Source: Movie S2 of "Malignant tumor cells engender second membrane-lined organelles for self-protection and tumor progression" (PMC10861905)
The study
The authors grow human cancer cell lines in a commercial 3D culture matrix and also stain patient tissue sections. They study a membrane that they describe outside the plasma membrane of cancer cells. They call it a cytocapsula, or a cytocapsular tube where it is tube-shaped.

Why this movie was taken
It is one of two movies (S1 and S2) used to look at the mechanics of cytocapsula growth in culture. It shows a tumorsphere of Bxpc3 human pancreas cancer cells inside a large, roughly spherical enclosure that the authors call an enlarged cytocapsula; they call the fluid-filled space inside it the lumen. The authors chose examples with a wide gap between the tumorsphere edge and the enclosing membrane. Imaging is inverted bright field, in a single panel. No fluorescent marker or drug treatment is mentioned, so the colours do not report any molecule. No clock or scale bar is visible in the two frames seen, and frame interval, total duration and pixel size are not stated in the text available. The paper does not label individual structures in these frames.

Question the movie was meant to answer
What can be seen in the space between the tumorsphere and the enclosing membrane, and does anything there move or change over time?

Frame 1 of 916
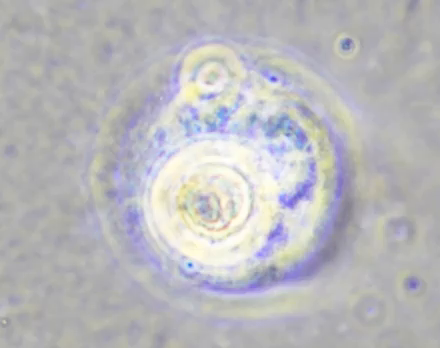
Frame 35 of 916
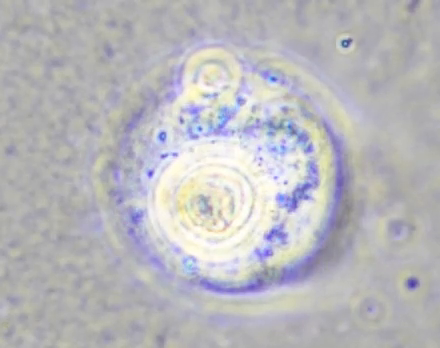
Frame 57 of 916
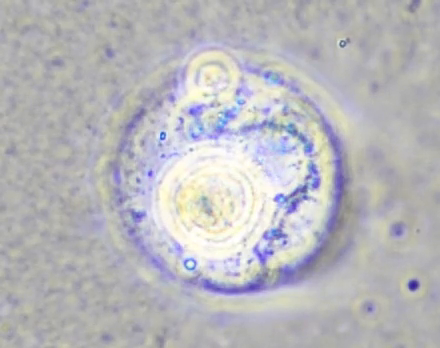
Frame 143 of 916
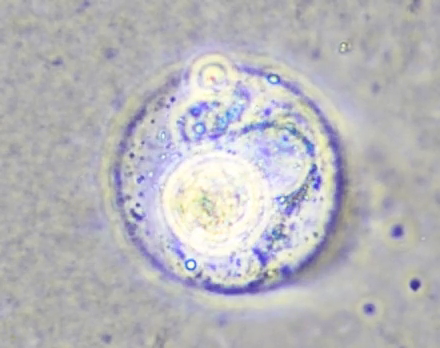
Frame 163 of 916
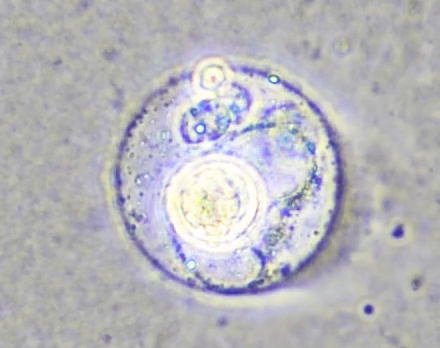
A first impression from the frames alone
The 'tumorsphere' behaves like a single smooth refractile sphere. Seen: the large body has a smooth circular edge at every depth and shows no lobed, multicellular outline. It changes from a broad disc with concentric rings (frames 1 to 57) to a compact, nearly saturated disc (frames 601 to 607). The small peripheral body changes in the same way in the same frames. Inference: the two may be the same kind of object at different sizes, such as a rounded cell, a giant vacuole, a lipid-like or fluid droplet, or a membrane bleb. If so, a cohesive group of dividing cells is not demonstrated in this movie. The mottled interior means cells inside are not excluded.

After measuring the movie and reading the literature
The "tumour ball" may be one rounded cell
In this one movie the bright body that the paper labels a tumorsphere and draws as five cells has a single smooth round outline, and its changing look comes from refocusing, so the movie does not show several cells, although the body is large enough by the paper's own scale that a few packed cells are not ruled out.

Two things come first. The test that would count cells, a nuclear stain of this object, is absent and cannot be run. And the size check went against my leading reading: single-nucleus Bxpc3 cells measure about 8-12 um by the authors' bars, whereas this body is 16-17 um.

The movie shows one large round enclosure holding a bright body that the authors label a tumorsphere and draw as five nucleated cells. The first reader saw one smooth sphere. In the sharper focal planes that is right: a circle fits the edge to within 1 px in 118 of 120 frames, against 0 of 101 frames for the Movie S1 tumorsphere at nearly the same pixel radius. It is not measured 'at every depth': over all 384 fitted frames only 159 reach 1 px, because defocus rings compete. S1 also has different optics, so it is an imperfect control.

The change from ringed disc to compact bright disc is focus. The interior pattern returns at matched focus (r=0.77-0.94) and is mostly lost at other depths (r=0.16-0.44). The small peripheral body brightens in step (Spearman 0.92), but any two refractile bodies under one focus knob would. Its interior is plainer than the large body's in 6 of 7 planes, with frame 163 the other way. The claim that the two are the same kind of object is therefore not supported.

What is the large body? One rounded cell remains my first choice, at about 48%. In the authors' own stained images a smooth, bright, ringed disc with a mottled centre holds one DAPI mass (Fig. S10B), and a wide capsule can hold one such body (Fig. 1B). Their verified clusters are lobed. But the size allows several cells, and saturation or lensing could hide borders, so a small compact ball stays at about 30%. A dense droplet is less likely because the mottle is structured and persistent.

The nearest outside paper I opened describes BxPC-3 cells lying inside other BxPC-3 cells, in a wide vacuole. The layout is similar, but nothing in this movie tests it.

Seen: outline, focus dependence, fixed mottle. Untested: cell number, cell state, the nature of the oval bodies. The conclusion covers one object only: this movie does not by itself demonstrate a multicellular tumorsphere. It does not question the stained tumorspheres elsewhere in the paper.

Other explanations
(1) Small compact multicellular ball, as the authors say: about 30%. For: volume on their own scale, mottled interior, DAPI-verified tumorspheres elsewhere in the paper, some large bright compact masses in Fig. S10A. Against: no lobe or cell border in any plane viewed; saturation and lensing could hide them.
(2) Acellular dense droplet, globule or debris ball: about 12%. For: smoothness, strong brightness. Against: fixed structured mottle. A watery vacuole or bleb is unlikely because the body contrasts so strongly with a watery lumen (inference; refractive index not measured).
(3) Tight pair, multinucleate or fragmented cell: about 10%.
(4) Large and small body are the same kind of object: not supported. Shared brightening follows from shared focus, and their interiors differ in 6 of 7 planes; different content is suggested, not proven.
(5) Biological change of the sphere during the movie: rejected; the pattern returns with focus.

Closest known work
PMC10861905 (source; opened): same object, read as a multicellular tumorsphere; its Figs. 1B and S10B give single-nucleus look-alikes.
PMC7563411 (opened): nearest outside paper. Spontaneous entosis in BxPC-3: an intact round inner cell in a wide vacuole inside a stretched host with a crescent nucleus. Same cell line and a similar layout; differs in being adherent, stained culture, while here the bodies are oval and nothing is stained.
PMC12524069 (opened, passages): BxPC3 undergoes entosis even in adherent culture; no matching movie seen.
PMC12210248 (opened, passages): sought a BxPC-3 diameter; none found.
PMC7452867 (search listing only).
No published critique of this movie appeared in the searches. Left as new: only that this one object lacks a visible multicellular outline.

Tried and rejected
Bright-mask circularity: failed, halo merges with the body. Automatic small-body radius: unstable, locks to the halo. Per-angle enclosure fit in S2: mostly failed, and the radial rim profile was unreliable, so size rests on the Fig. S7 bar by eye. Dark-ring fit of S1: hit its band limit. Refractive-index sign: not recoverable (unknown focus direction, saturation). Published BxPC-3 diameter: none obtained.

